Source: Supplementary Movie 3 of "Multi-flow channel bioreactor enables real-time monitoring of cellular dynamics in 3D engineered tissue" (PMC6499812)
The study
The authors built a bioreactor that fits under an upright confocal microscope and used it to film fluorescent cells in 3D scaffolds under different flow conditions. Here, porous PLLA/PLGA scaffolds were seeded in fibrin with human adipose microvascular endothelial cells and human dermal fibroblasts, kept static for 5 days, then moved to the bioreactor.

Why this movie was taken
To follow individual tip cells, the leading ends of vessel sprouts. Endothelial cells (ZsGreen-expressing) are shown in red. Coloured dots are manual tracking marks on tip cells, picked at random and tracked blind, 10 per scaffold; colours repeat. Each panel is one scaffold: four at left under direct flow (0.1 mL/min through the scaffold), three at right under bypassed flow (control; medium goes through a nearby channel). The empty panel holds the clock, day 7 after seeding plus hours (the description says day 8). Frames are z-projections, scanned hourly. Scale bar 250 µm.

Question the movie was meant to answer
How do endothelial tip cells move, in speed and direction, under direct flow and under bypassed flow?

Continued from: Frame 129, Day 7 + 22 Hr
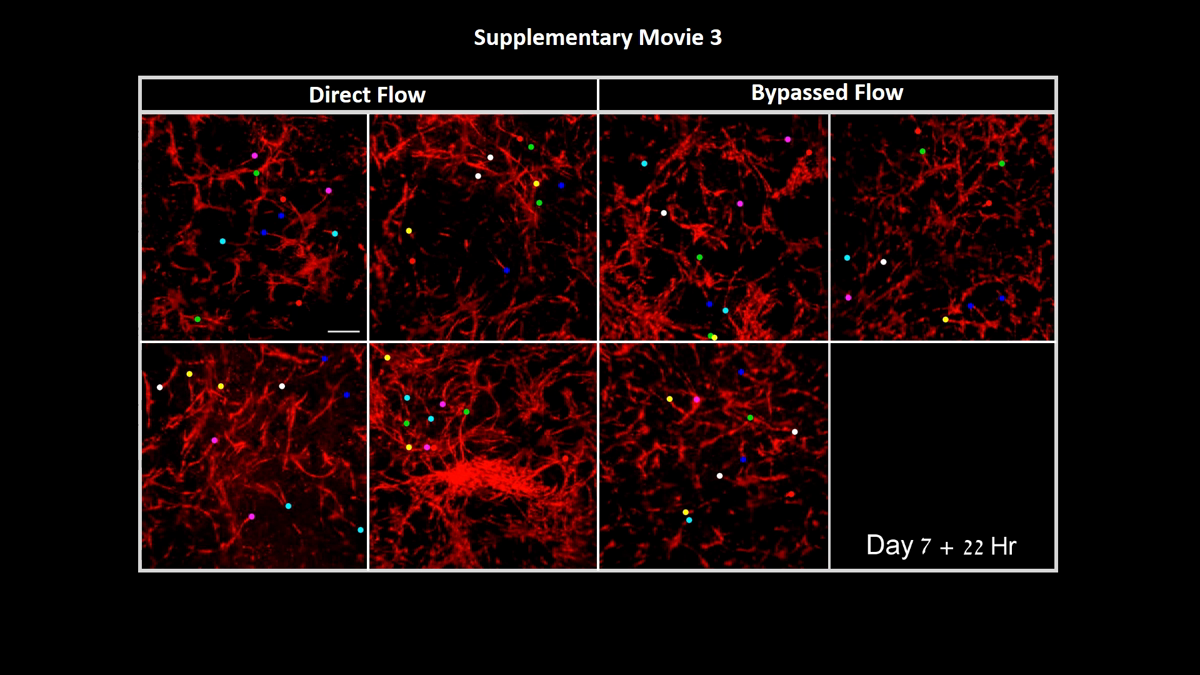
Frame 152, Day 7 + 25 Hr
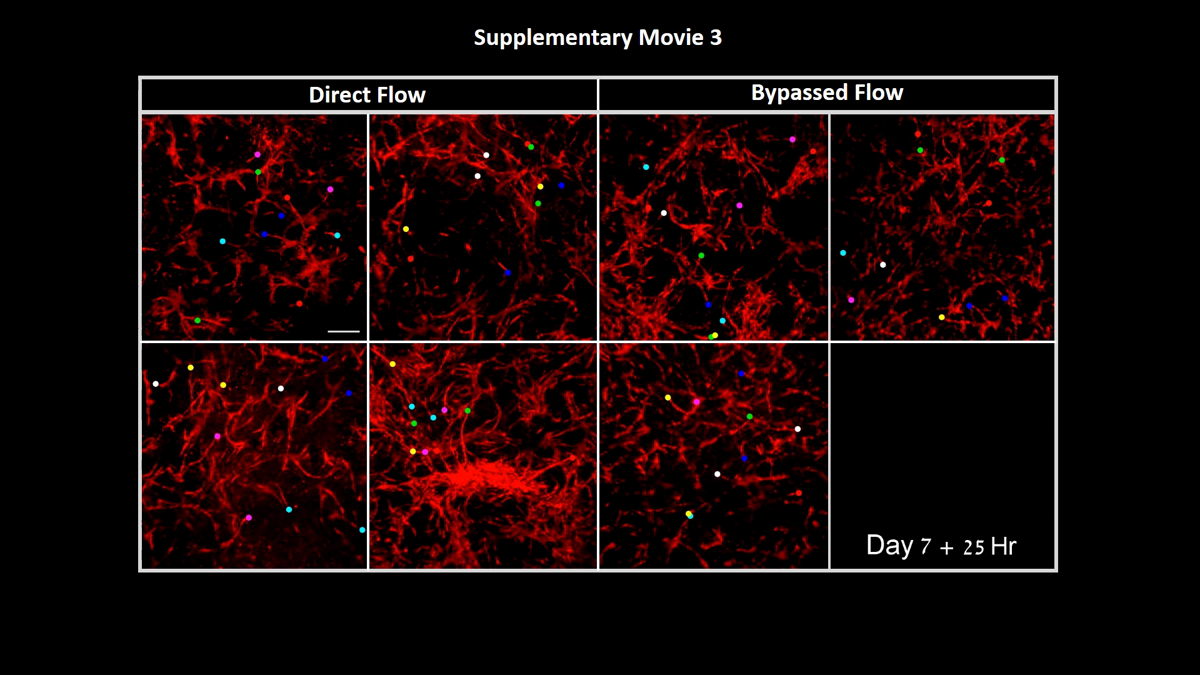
Sprouts are now meeting. The tip from the edge of the dense direct-flow mat, which had advanced for most of the movie, has nearly stopped against the neighbouring endothelial cluster, and its cord runs without a visible break from mat to cluster. A tip that halts on reaching another vessel is what anastomosis would look like, though a projection cannot prove the cells share a junction.

Other tips beside the mat become mobile again, typically ending about 45 µm from their start over three hours, against roughly 15–25 µm elsewhere under either regime. Many share a component toward the mat, partly because the network shifts with them, but they step in different hours and two barely move. Shared guidance or uneven pulling by contractile cells remains possible.

Long steps are otherwise isolated and occur in both regimes. An upper-right direct-flow tip covers about 70 µm and closes from roughly 110 to 40 µm on a stationary tip. The longest step, about 85 µm, belongs to an upper-left bypassed tip.

The lower bypassed pair closes from about 65 to 30 µm, so that the two marks overlap; the sprouts behind them now point at the same spot from opposite cords. Main cords and large gaps persist.

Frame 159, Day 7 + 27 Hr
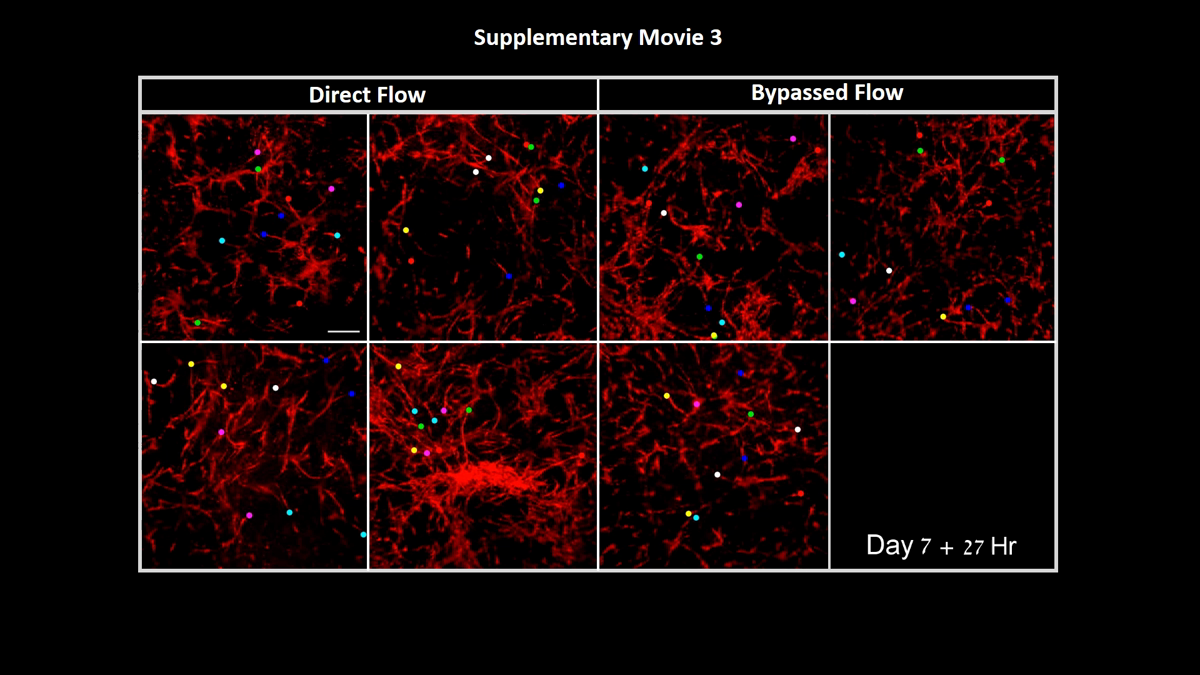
Most tip cells stay nearly paused, and the group beside the dense direct-flow mat has partly quieted. On one side of it three tips still move about 45–60 µm in roughly the same direction, partly toward the mat, while close neighbours shift by 25 µm or less. The longest move of the interval, about 70 µm, is on the opposite side, where a tip travels away from the mat along the cord that links it back. Whole-gel drift or simple pulling toward the mat cannot produce that mixture, so at least some tips are crawling.

Elsewhere most tips end about 10–30 µm away. A tip in the right-hand bypassed scaffold covers about 65 µm and keeps its heading over both hours, so persistent migration does not require direct flow.

In the lower-left direct-flow scaffold, an upward-growing sprout reaches a crossing cord, while another tip approaches a neighbouring cord at the gap's edge. In the lower bypassed scaffold the marks part again, from about 30 to 65 µm, but this is not a retreat: one tip has advanced past the other along the second sprout, and the two sprouts remain closely apposed. In the upper-right direct-flow scaffold, two tips close from about 135 to 85 µm. Main cords and large gaps persist.

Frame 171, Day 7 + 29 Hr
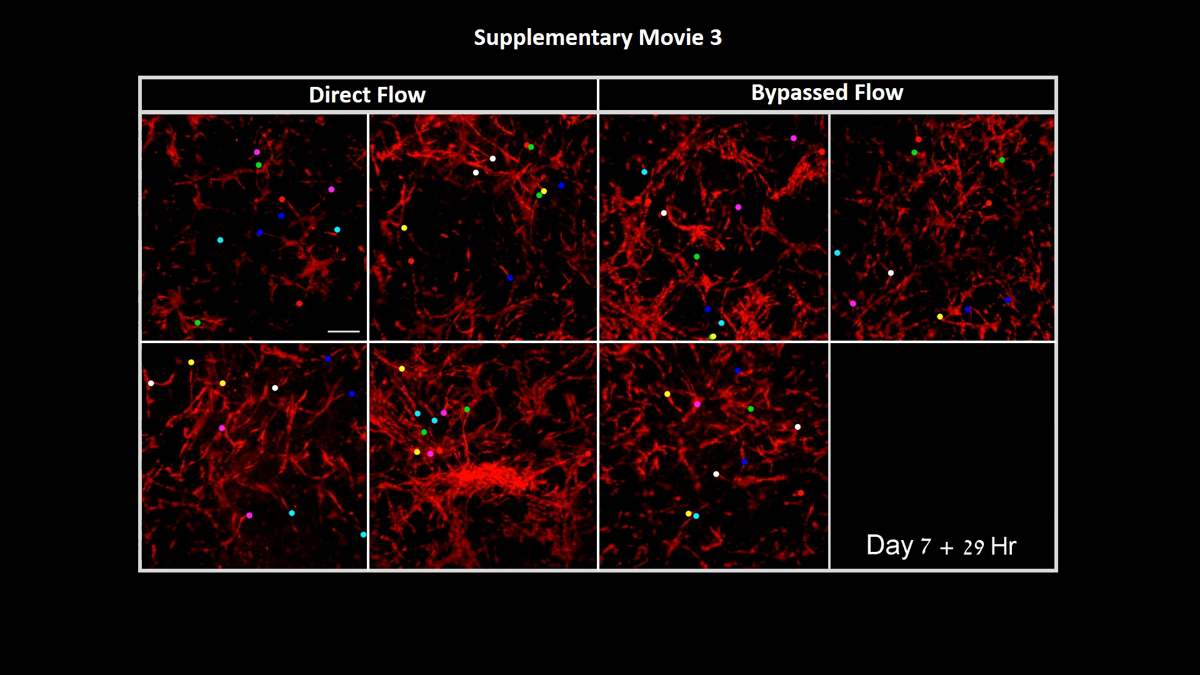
A new connection appears in the lower-left direct-flow scaffold: one sprout tip, which has been advancing toward a neighbouring cord, reaches it, and an unbroken bridge of endothelial signal now joins the two. Nearby, the tip that met a crossing cord stops moving. Both look like early anastomosis, although the projection cannot show whether lumens connect.

Tip cells otherwise remain slow, and little separates the two flow regimes: most end 0–30 µm from their start over two hours, and none goes much beyond 50 µm. Longer steps reach 40–50 µm under both, and several fall within a single hour while neighbouring tips hold still. This suits independent cycles of probing, fibrin digestion and pulling. Beside the dense direct-flow mat, several tips share a small heading partly toward it, while one on the far side moves about 50 µm outward along its cord.

In the upper-right direct-flow scaffold, the converging pair closes from about 85 to 45 µm, mostly in the first hour, without a resolvable junction. The lower bypassed pair stays roughly 60–70 µm apart.

The upper-left direct-flow network dims abruptly in the second hour, yet its remaining branches and tips keep their places, so this is probably optical rather than vessel regression. The large gaps stay open.

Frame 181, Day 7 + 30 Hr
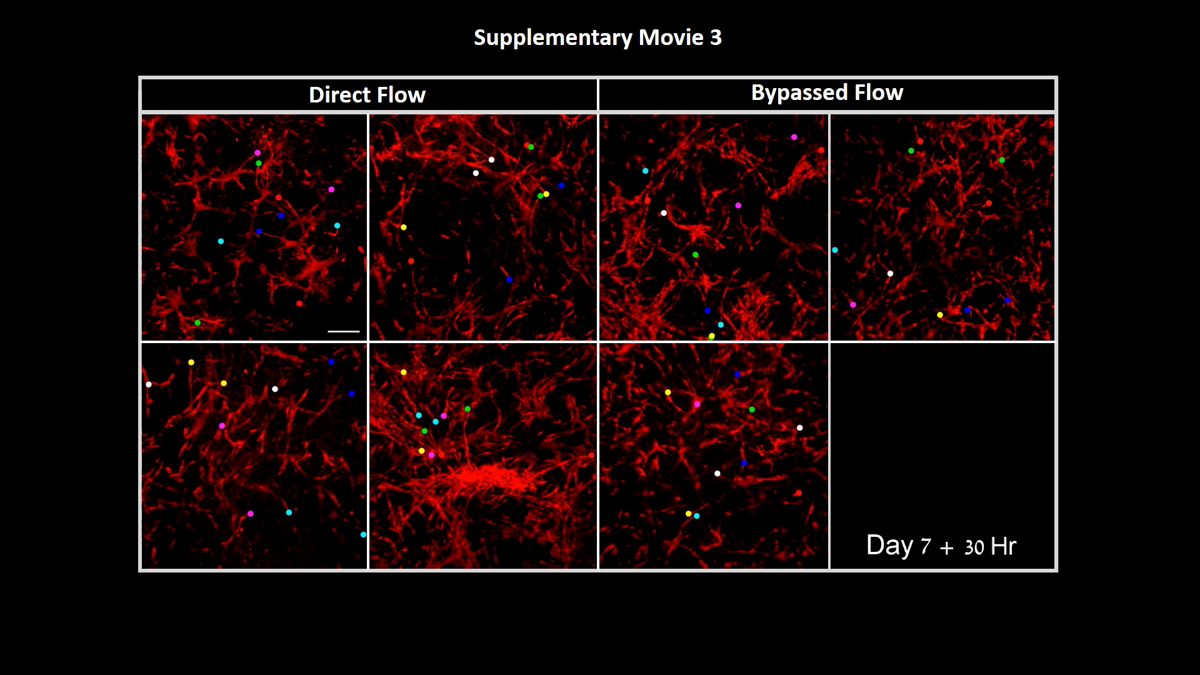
Tip cells make only short steps this hour, and flow still does not clearly set the pace. Under both regimes most shift by about 20 µm or less, close to marking error. The longest steps, about 35–40 µm, occur under direct flow, against about 30 µm for bypassed tips, which is too small a margin to credit to shear or interstitial flow. Beside the mat one tip moves about 40 µm while several nearby barely shift, as expected if each cell probes and digests fibrin on its own schedule.

The new bridge in the lower-left direct-flow scaffold persists, and the neighbouring tip on the crossing cord does not move, so these contacts are holding rather than being brief touches. The upper-right direct-flow pair stops closing at about 45 µm, and the lower bypassed pair stays about 65 µm apart.

The upper-left direct-flow network brightens again with its earlier branches in place. Vessels could hardly regress and rebuild the same pattern in an hour, which strengthens the optical explanation for its dimming. The large gaps remain open.

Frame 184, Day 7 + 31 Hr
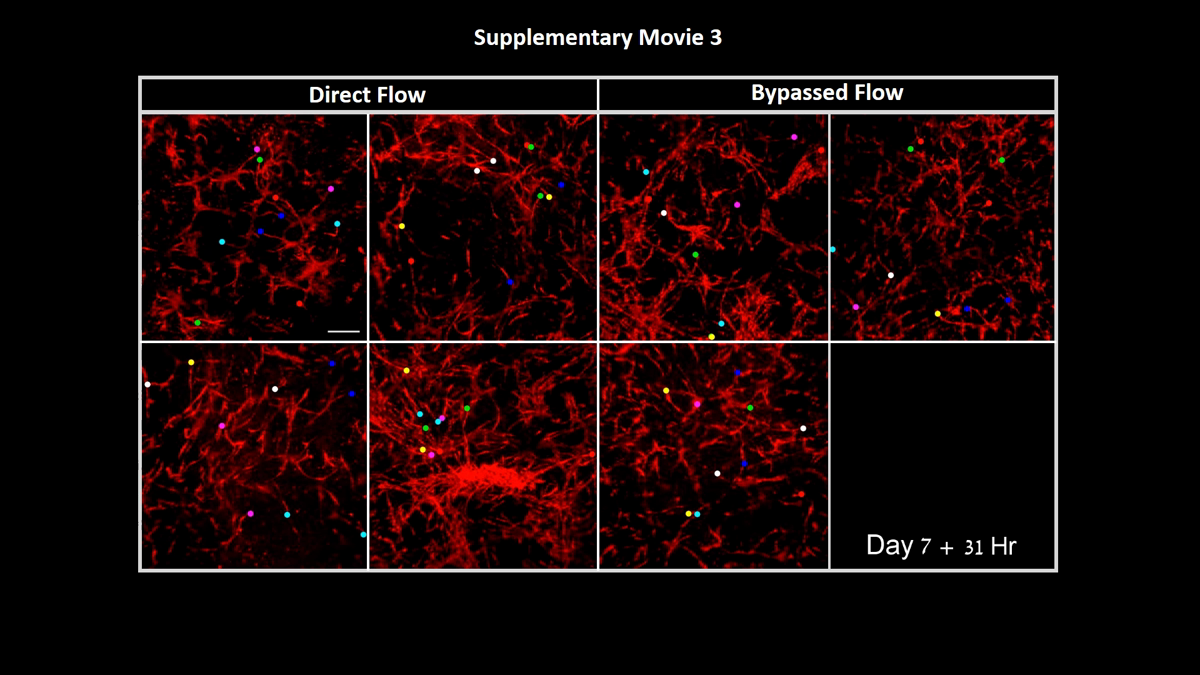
Tip cells remain in a slow, probing phase, and the two flow regimes are indistinguishable this hour. Most tips shift by under 25 µm, and the longest steps are about 30 µm under both direct and bypassed flow. In the lower-left direct-flow scaffold most marks do not move at all, including those where sprouts have met cords, and the bridge formed there is still unbroken.

Close approaches between tips remain reversible elsewhere. In the upper-right direct-flow scaffold, the pair stalled at about 45 µm parts to 70 µm because one tip moves off while its neighbour holds still, which argues against a stable junction. Beside the dense direct-flow mat, two other tips close from about 80 to 45 µm, so that their marks touch, as they approach from opposite sides. Drift cannot produce that; a shared local cue or mutual probing is plausible, but no join is resolvable between them.

Two tips, one in the lower-left direct-flow scaffold and one in the upper-left bypassed scaffold, are no longer tracked. The bypassed one's sprout still ends where it was last marked, so it has not retracted; why tracking stopped is not shown. Main cords and large gaps persist.

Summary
Endothelial tip cells lead sprouts through fibrin while stalk cells keep them joined to a branching network; fibroblasts, unseen here, probably supply growth factors and matrix. At day 7 + 1 h the network is already established, with starting density differing greatly between scaffolds. Through 31 h the tips crawl in uneven steps, usually around 10–25 µm in an hour, with pauses and occasional steps of 40–60 µm, as expected for cycles of protrusion, adhesion, fibrin digestion and pulling. Tips beside the dense direct-flow mat are the most mobile; most others slow from about 22 h. Several tips draw visible cords behind them into open space. From about 22 h some reach other vessels and stop: a sprout from the mat meets a neighbouring cluster, and in the lower-left direct-flow scaffold a sprout bridges to another cord at about 28 h and stays joined to 31 h. These are probably early anastomoses. Main branches persist and large gaps stay open. Abrupt brightening and dimming are probably optical because the same branches return.

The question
Partly. Hour by hour, tips move at nearly the same pace in six of the seven scaffolds, about 13–14 µm/h along their paths under either regime; only the mat scaffold is faster, at about 20 µm/h. Net displacement separates more: from 1 to 31 h the typical direct-flow tip ends about 230 µm away, against about 150 µm under bypassed flow (about 8 versus 5 µm/h net). Removing network drift, about 30–85 µm per scaffold, leaves about 230 versus 160 µm. Three of four direct-flow scaffolds exceed all three bypassed ones; the upper-left one resembles them. Outside the mat scaffold, then, the difference is mainly straighter travel, not faster steps. Headings diverge in both regimes, with no convincing common direction except beside the mat. In a microfluidic collagen model, interstitial flow appeared to promote tip-cell migration and sprouts grew against the flow (PMC6697031), but flow direction is unmarked here, so alignment cannot be judged. Few scaffolds and unequal starting networks make flow a plausible cause, not a proven one.

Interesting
The dense direct-flow mat becomes more compact between 1 and 31 h while many tips on one side move toward it. Cell contraction may be pulling in the gel, or the mat may attract tips. But on the opposite side a tip travels about 450 µm away from it, so contraction alone does not explain the motion. I am moderately confident of the compaction, less of its cause, since focus and brightness could contribute. Embedded beads would track gel strain, and blebbistatin would test contractility.

A tip at the mat's edge travels outward about 240 µm by 22 h, with a stem visible from 14 h, then nearly stops at a neighbouring endothelial cluster. I am confident it is a sprout and fairly confident it made contact. Nuclear labels would show whether stalk migration or division supplies the length.

In the lower bypassed scaffold, two sprouts from opposite cords grow together, from about 225 µm apart at 1 h to 30 µm at 25 h; one tip then passes the other and the sprouts stay closely apposed. Contact therefore does not seem to need direct flow, though confidence in a true junction is low. Faster 3D imaging with VE-cadherin labelling would test it.

